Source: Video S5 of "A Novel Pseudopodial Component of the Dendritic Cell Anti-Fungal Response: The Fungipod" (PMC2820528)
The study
The authors culture immature dendritic cells from human blood monocytes, expose them to zymosan (killed yeast cell wall particles) or yeasts, and study the "fungipod", a protrusion of the dorsal cell membrane that contacts the particle. They examine its form, cytoskeleton, movement, receptors and possible function.

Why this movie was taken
It is part of the description of fungipod dynamics in live cells. It is a single-panel transmitted-light DIC time-lapse with no fluorescent marker; grey relief reflects optical gradients, not any particular molecule. The text describes the filmed fungipod as attached to a zymosan particle; no label in the frames shown marks the cell, the particle or the fungipod. The printed clock runs from 0.0 to 33.2 min over 240 frames (roughly 8 s per frame, calculated); playback is 250 times real time. Time zero is not defined relative to zymosan addition. White scale bar 5 µm. No drug treatment is stated.

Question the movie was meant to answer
How, if at all, do the shape and position of a fungipod and its attached particle change over about half an hour?

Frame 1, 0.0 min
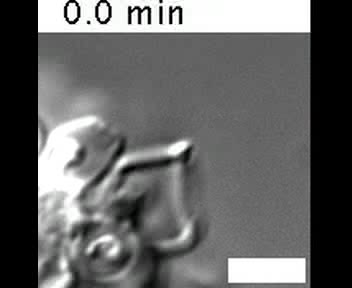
This is an immature human dendritic cell, a sentinel that samples its surroundings with thin, actin-driven membrane folds and captures microbes through surface receptors. Zymosan offers it yeast cell wall mannans and β-glucans, which such cells bind through lectins including CD206 (mannose receptor) and Dectin-1. Usually binding leads to a phagocytic cup that closes over the particle. A fungipod instead grows out from the dorsal membrane at the contact. Other work on it points to actin-dependent growth and a requirement for CD206. By following one living fungipod for about half an hour, the movie asks whether this structure is a fixed tether or is continually remodelled, and whether its particle moves with it.

At the start, the cell already has well-developed protrusions. Its thick, granular body lies at one side, and a thin sheet reaches several micrometres out from it, bordered by ridged edges that meet in sharp corners, as if stiffened by bundled actin, though DIC cannot show actin. Two bodies of about 3.5-5 µm flank the sheet's root and are probably zymosan: a rounded, ringed one and a bulky, strongly refractile one next to the straight upper ridge. Their size, and the ringed outline of one, match the zymosan marked in the study's companion recordings, though DIC alone does not exclude a vacuole. A fungipod grows outward from the contact, so its particle may sit at the root and need not ride on the moving end. One frame cannot tell growth from retraction.

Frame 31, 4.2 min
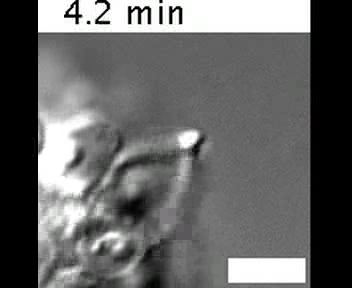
The cell sweeps the outer margin of its sheet in a wide arc and then presents the starting shape again, so this protrusion is no fixed tether. In the first 1.3 min the upper ridge lengthens and bows while the lower corner shrinks and the far edge fades. By about 2 min the ridge has become an arc curling around the sheet, its thick end having swept more than 5 µm toward the lower side at roughly 4 µm/min. That arc softens by 2.7 min, and by 3.3 min a straight ridge stands again at the upper base, bordering a thin curved edge. It has lengthened by 4.2 min, nearly restoring the starting shape. The thick end is not seen travelling back: the lower rim fades while a new corner forms above.

A curved sheet turning about its root and passing through focus would do this. So could actin polymerising at one edge and disassembling at another, which in other cells drives membrane ruffles. Because the ridges bend within a minute or so, my suggestion of stiffening bundles now looks doubtful. Both candidate particles stay essentially put, so which one is attached remains unsettled, and the sheet may be ordinary ruffling beside the fungipod.

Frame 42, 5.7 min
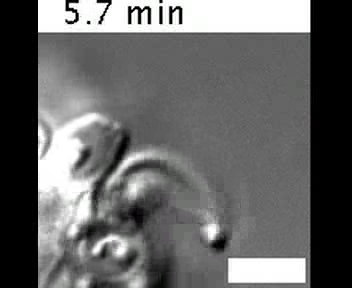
The cell is swinging its protrusion sideways while keeping the root anchored. The compact, refractile tip travels about 6-7 µm along a smooth arc toward the lower side of the cell, starting slowly and moving at roughly 5 µm/min after 4.7 min. As it goes, the descending far edge straightens, tilts outward and fades, while the upper margin lengthens and bends into an arch ending at the tip by 5.7 min. Actin growth along one margin with disassembly along the other could steer it so, though a flexible fold rotating through focus, or even fluid drag on its tip, could contribute.

The tip keeps its identity throughout, so it should be added to my candidates for the zymosan; at about 1.5-2 µm it could equally be a thickened membrane fold. This second sweep repeats the one of 0.6-2.2 min along nearly the same path and in the same direction, about 4 min after the first began. One persistent sheet turning repeatedly would explain that better than ridges being built anew, although a return stroke out of focus cannot be excluded. The ringed body barely moves.

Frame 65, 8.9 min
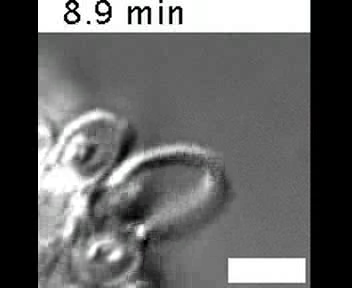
The cell is opening its swinging protrusion into a broad sheet, then drawing one corner back to the cell body. By 6.2 min the compact tip gives way to a curved far edge about 6 µm long. Actin assembly alone would have to be very fast to build that in half a minute, so existing membrane probably unfolded or tilted into focus. By 7.7 min the edge is straight between two sharp corners, suggesting a membrane under tension. The lower corner then moves some 3-4 µm toward the ringed body, fastest before 8.3 min, while the upper margin stays extended and bows outward; local actin disassembly, contraction or further folding could do this.

My claim that the tip keeps its identity fails: it was probably a sheet corner seen end-on, and is now a weaker zymosan candidate. The bulky refractile body gains a rounder rim around an inner ring, consistent with a particle in a membrane pocket or a focus shift. Both bodies stay nearly in place.

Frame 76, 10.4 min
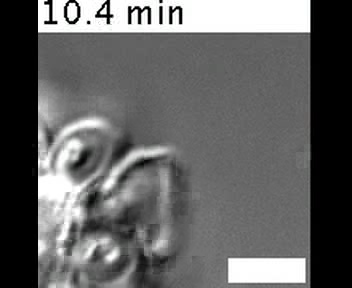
The cell sweeps the outer part of its sheet toward the lower side for a third time, then draws it in. The sweep begins near 8 min, again about 4 min after the previous one, and follows the same direction, so a recurring turn is more likely than irregular ruffling. At first the sheet rounds into a lobe and its lower margin bulges outward, while the reach hardly changes; the far margin blurs meanwhile, so the sheet is probably tilting as well as bending. By 9.7 min a sharp corner interrupts the upper margin some 2-3 µm short of the old tip. That corner then holds while the far edge straightens and pulls inward by about 2 µm, ending almost 6 µm long between two corners, much as at 7.7 min.

A recurring straight edge supports tension across a flexible membrane. Actin disassembly or contraction could shorten the sheet, but folding could too. The bright spot where the lower corner had arrived at 8.9 min stays put as a separate lower corner opens beyond it. The corner had moved there only moments before, so an overlapping fold fits better than full retraction or a fixed attachment. Both rounded bodies shift by only about half a micrometre or less, and neither follows the sheet; the bulky one's concentric rim still suggests a particle in a pocket.

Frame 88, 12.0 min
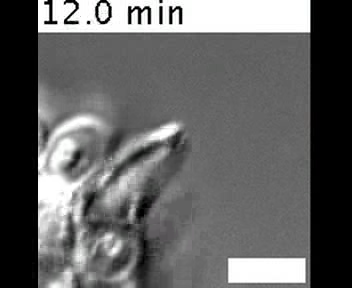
The cell is folding its broad sheet back into a narrow, pointed protrusion and swinging it away from the ringed body. The lower corner is pulled in first, then slides about 2.5-3 µm along the sheet's base, mostly after 11.2 min. Meanwhile the tip advances about 1.5 µm and the upper margin straightens from an arch, so the far edge becomes a slanted side. Because one margin extends as the other gathers in, whole-sheet retraction is unlikely. Actin assembly along the upper margin with disassembly or contraction below could do this, but so could a flexible sheet rotating about its root, and DIC cannot separate them.

The spot by the ringed body that I called a possible fixed attachment is no longer distinct, and the corner passes its site, which favours an overlapping fold. Both rounded bodies shift by only about half a micrometre without following the swing, leaving the attached zymosan unidentified.

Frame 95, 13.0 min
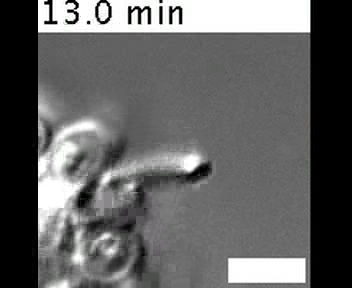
The cell reverses the swing and collapses its tapered sheet into a narrow stalk with a blunt, refractile end. The tip barely moves until about 12.4 min, then sweeps some 2.5 µm toward the lower side of the cell at roughly 4 µm/min, turning the stalk by about 30°. Its length stays near 7 µm, so this is bending or rotation about the root rather than growth. The thin membrane below the ridge narrows and vanishes, and its base gathers into a lumpy mound beside the ringed body.

The web may be folding, being withdrawn, or turning edge-on, which would make a sheet look like a rod. A stiff ridge carrying a flexible web would fit, perhaps actin-supported along the ridge and pulled from its base, though fluid drag could help.

The compact tip seen at 4.7-5.7 min has returned. I ranked it low as a zymosan candidate, but its recurrence at the same end makes a small attached particle worth reconsidering; a thickened corner remains possible. Neither rounded body follows the swing.

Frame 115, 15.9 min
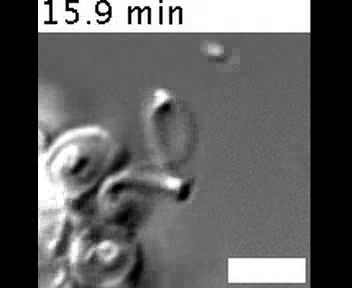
The cell unfurls a second lobe of membrane from its stalk and draws that lobe up into a new corner. A thin arched edge opens over the stalk by 13.4 min, so the web I saw vanish had probably folded or turned edge-on. The new corner rises about 2 µm between 14.0 and 14.9 min, becoming as compact and refractile as the stalk's tip. The margin between them then straightens into a narrow band about 5.5 µm long, and by 15.9 min that band opens into an oval loop, as a curved sheet would when twisting. Meanwhile the stalk shortens by over 1 µm, mostly early, then swings toward the ringed body.

Actin growth could raise the lobe while disassembly or contraction shortens the stalk; unfolding could contribute.

A refractile tip formed at a sheet corner with no particle seen arriving, which weakens my revived small-zymosan idea. A small free body appears at 15.9 min, origin unknown. The bulky body's rim is clearer, still fitting a pocketed particle or focus change; neither rounded body follows the swing.

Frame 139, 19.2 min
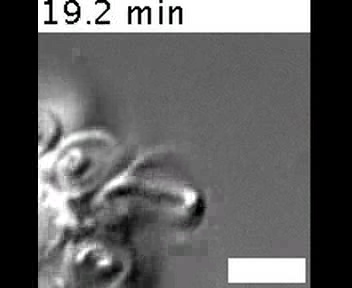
The cell is folding its raised lobe down into the stalk as the whole protrusion bends toward the ringed body. The loop rounds and sinks alongside the stalk, losing its refractile corner by 16.9 min, while the stalk's tip swings about 3 µm by 17.5 min. By 18.0 min, one continuous curved margin replaces loop and stalk, so they were probably parts of one twisted sheet. The arch then straightens outward as the tip swings back, and a second thin edge opens above it by 19.2 min.

The anchored root and reversible bending favour repeated refolding over net retraction. Local actin assembly and contraction could drive it, with passive flexing contributing.

The corner's disappearance without a particle being released further weakens the idea that it held zymosan. The free body seen at 15.9 min probably drifted past uncaptured. The bulky body still ignores the swing; the ringed body turns lumpier, by remodelling or a focus change, and a third rounded profile at the cell's side becomes another candidate.

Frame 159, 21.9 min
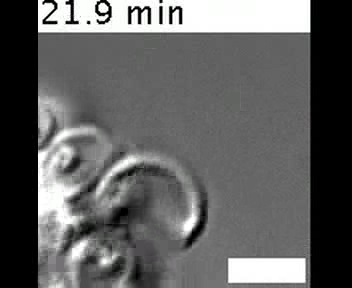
The cell splits its protrusion into two arms, then joins them in one curved sheet. The thin upper edge sharpens into a narrow ridge with a small knob at its end by 20.0 min, while the lower stalk keeps its refractile tip. By 20.9 min the stalk's shaft fades. A margin then bridges the roughly 3 µm gap, and by 21.9 min one arc about 11-12 µm long runs from the root to the tip, which has moved about 2 µm toward the ringed body.

The arms were probably opposite margins of a twisted sheet that untwisted or tilted into focus; actin assembly along the rim could contribute. The tip stretches along the rim as the arc forms, as a folded corner would and a rigid zymosan particle would not.

Free bodies drift past uncaptured, one passing beside the ridge's end at 20.2 min without sticking, so fluid drag remains plausible. The bulky body creeps inward by only about half a micrometre over the whole interval while the root stays put, so it still shows no coupling to the sheet.

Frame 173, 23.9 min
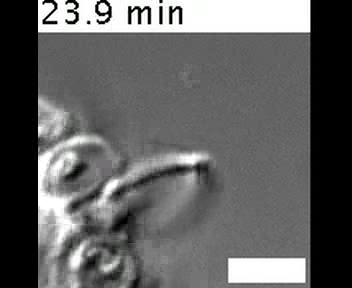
The cell is re-folding the broad, curved sheet into a stiff-looking ridge that carries a thin web. Little changes until about 22.5 min. The lower end of the arc then loses its sharp refractile tip, and by 22.9 min a corner appears in the upper margin. That corner sharpens and moves just over 1 µm outward as the margin straightens into a ridge about 6.5-7 µm long. The far edge fades to a faint curve, so the web has probably tilted out of focus rather than been withdrawn.

Actin assembly along the ridge could help, but tension and folding may suffice. This nearly repeats the geometry at 4.2 min, favouring reversible reshaping over progressive growth.

One refractile tip dissolves while another forms elsewhere on the rim, further evidence that these tips are folded corners, not zymosan. The bulky body shifts about half a micrometre late on, and its rim looks more complete, while the ringed body's concentric outline returns, so its earlier lumpiness was probably a focus or orientation change.

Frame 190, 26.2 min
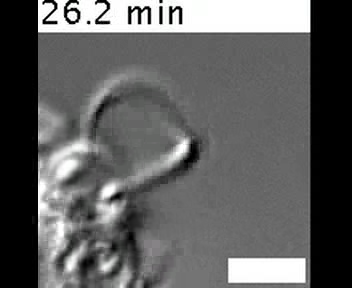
The cell swings its folded sheet away from the ringed body, then opens it on the opposite side, over the bulky body. The tip moves about 2 µm by 25.1 min as the web narrows and fades, leaving a stalk with a refractile end. That stalk widens into an oval by 25.4 min, and by 26.2 min into a lobe about 7 µm across, with an arched rim and one sharply refractile corner.

Opening several micrometres in tens of seconds favours a curved sheet turning from edge-on to face-on. Actin assembly could extend its rim, while contraction or drag turns it. The old tip dissolves and a new corner sharpens, again as folds would. The ridge I called stiff disappears as the sheet opens, so it was probably folded or edge-on membrane.

The bright knob at the root stays put, consistent with an anchor. The arch now meets the bulky body's outline, but DIC cannot distinguish attachment from overlap; that body's rim fades while its core barely moves.

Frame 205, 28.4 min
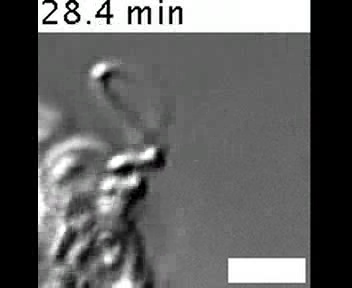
The cell takes its sheet through one cycle of shapes and begins it again within about 1.7 min, and each pass leaves a short bar at the sheet's base. The outer corner first draws in about 3.5 µm by 26.9 min, so the arm behind it becomes a short stub, while the arched rim sharpens into a refractile tip that then dips toward the bulky body. By 27.2 min the sheet has opened again with a straight far ridge. It narrows to a multi-edged band, swings out as an arm by 27.7 min and reopens as a triangle at 28.1 min. By 28.4 min this arm too has shortened into a stub, and the tip stands within half a micrometre of its place at 26.7 min.

Such fast cycles fit a flexible sheet twisting and turning through focus, perhaps with actin turnover or contraction at its base; fluid drag remains possible.

My fixed-root idea needs correcting. The first stub persists while the second settles nearly 2 µm beyond it, so the free sheet now springs from a point farther out, and the base has gained a folded or wound segment. The bulky body does not follow as the sheet leaves it, so their contact at 26.2 min was probably overlap.

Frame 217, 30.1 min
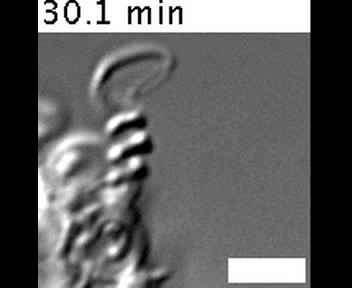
The cell is winding or pleating the base of its sheet into a banded stalk, adding a third band as the free membrane turns. The sheet opens into a loop by 28.6 min, then its refractile tip sweeps outward. By 29.2 min it forms an arm about 5 µm long that shortens and thickens into a third transverse bar by 29.7 min. The bars sit about 1.6 µm apart, and the sheet reopens beyond them as an oval loop.

This is the third pass through one order of forms: tip beside the bulky body, loop, outward tip, arm, bar. A sheet rotating in one direction would repeat that order and coil its root, whereas one swinging back and forth should run it backwards half the time and stack pleats. Rotation is therefore more likely, though DIC cannot give its sense in depth. Local actin assembly or contraction probably drives the turning, and membrane adhesion might hold the bands.

The bars persist while the sheet flickers, so my view that reversible reshaping outweighs progressive growth needs revising: the stalk accumulates structure. Both rounded bodies drift only about half a micrometre, so the attached zymosan remains unidentified.

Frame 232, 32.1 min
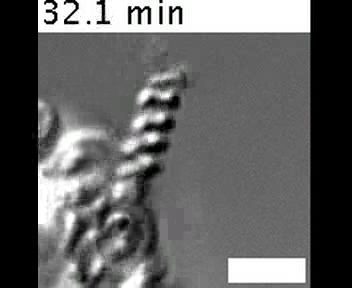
The cell is converting its free sheet into a longer banded stalk, which goes from three bands to five. By 30.7 min the loop has turned edge-on into an arm that settles as a fourth band, and a faint fifth appears beyond it by about 31.4-31.7 min, so roughly one band forms per minute. Existing bands hold their places until 31.7 min, so new ones are added at the outer end. The stalk then leans away from the bulky body, and the last two bands sharpen, probably by tilting into focus.

Near-equal spacing of about 1.5 µm and a shared slant favour coiling over back-and-forth pleating, though DIC cannot establish a continuous helix. Turning of the sheet, perhaps driven by actin, could wind it.

My repeated "swings" and "refolding" were therefore probably, at least in part, rotation seen in projection. No particle is recognisable at the stalk's end, and the bulky body does not follow the lean, so the zymosan remains unidentified.

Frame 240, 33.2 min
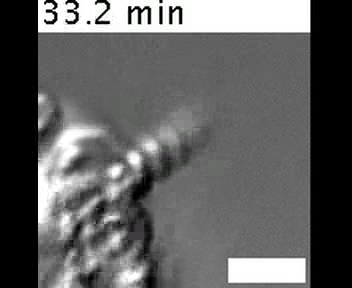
The cell adds one more turn to its banded stalk and then bends the stalk over as one unit. The faint rounded outline beyond the fifth band at 32.2 min flattens into a sixth bar by 32.4 min, so it was probably the next turn of the sheet and not a particle. From 32.2 to 33.2 min the stalk leans about 30-35° further from the bulky body, pivoting near its base. The bands keep their order as their outlines change abruptly, near 32.5 min, from bars to a row of bright knobs, so the bends are held together, perhaps by membrane adhesion or internal actin. The outer end blurs until about five knobs can be followed, and band spacing shrinks slightly, so the stalk is probably tipping out of focus rather than shortening. Contraction or actin turnover at the base could bend it, as could drag.

No further band is seen once the lean is under way, but the blurred end could hide one. Neither rounded body follows the lean. The movie shows a sheet remodelled into a persistent, probably coiled stalk, but does not show which particle it is attached to.

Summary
An immature dendritic cell keeps a protrusion of its surface membrane in motion, presumably through actin growth, disassembly and contraction, although DIC shows none of these. From 0 to about 26 min the protrusion behaves as a flexible sheet reaching 6-7 µm from the cell. Its outer margin first sweeps toward the lower side three times, starting about 4 min apart (0.6, 4.2 and 8 min), each time in the same direction and without a clearly visible return. Later sweeps are less regular, and one visibly reverses (17.5-19.4 min). The sheet opens with straight edges and sharp corners (0.0, 7.7, 10.4 min), narrows to a stalk (13.0 min), twists into a loop (15.9 min), bends as an arch (19.2 min) and opens as a 7 µm lobe (26.2 min). Its tips appear and dissolve along the rim, as folded corners would.

From about 27 min the changes accumulate. Each pass of the sheet through one order of forms leaves a bar at its base: the first at 26.9 min, the second at 28.4, the third at 29.7, the fourth at 30.9, a fifth by 31.4-31.9 and a sixth by 32.4 min, about 1.5 µm apart. New bands form at the outer end, probably by winding, so earlier "swings" were probably partly rotation in projection. After 32.2 min the stalk tilts as one unit, its order of bands preserved. The rounded bodies nearby shift only slightly and independently.

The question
The movie answers partly. If the moving protrusion is the fungipod, its shape is clearly dynamic: it reshapes within tens of seconds (4.2-5.7, 25.1-28.4 min), then remodels into a banded stalk that persists to the end (26.9-33.2 min). Its free end sweeps several micrometres, while its base stays near the same part of the cell and the point from which the free sheet springs moves outward as bands are added.

The particle's position is answered less firmly. The bulky and ringed bodies flanking the root match, in size and ringed outline, the zymosan marked in the study's companion recordings, so both are probably particles. Each stays within about 2 µm of its starting place and neither follows the sweeps. If either is the attached zymosan, the fungipod moves without carrying it. The movie does not show which one is attached, or exclude a particle out of focus. No particle can be identified at the protrusion's tip, and the faint outline beyond the last band at 32.2 min became another band. The movie also cannot show that zymosan causes the motion.

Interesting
1. The sheet gains six evenly spaced bands, one every 1.0-1.5 min for most of the series, from 26.9 to 32.4 min. Turning in one direction could wind it into a coil. Free filopodia of other cells rotate and can coil through twist in their actin core, at a mean of about 0.4° per second, slower when myosin V or X is silenced (PMC8960877). If each band here is a full turn, this sheet turns roughly ten times faster, so the same motor mechanism cannot be assumed. I am confident in the bands and moderately confident in winding over pleating. Fast three-dimensional imaging of a membrane dye would show handedness; actin or myosin inhibitors would test the drive.

2. Sharp refractile corners form, dissolve and reappear along the rim, joined by straight edges (0.0, 10.4, 26.2 min). This suggests a tensed, folding membrane rather than a carried particle. Confidence is fairly high for folds, low for tension. Labelled zymosan with a membrane marker would separate fold from particle, and an optical-trap tether could measure tension.

3. The stalk tilts about 30-35° after 32.2 min while its bands stay in order. Adhesion between turns or internal actin may have stiffened it, whereas drag could supply the motion. Confidence is moderate for cohesion, low for cause. Live actin imaging, a gentle controlled flow and actin disruption would tell whether the stalk is stiff and what bends it.

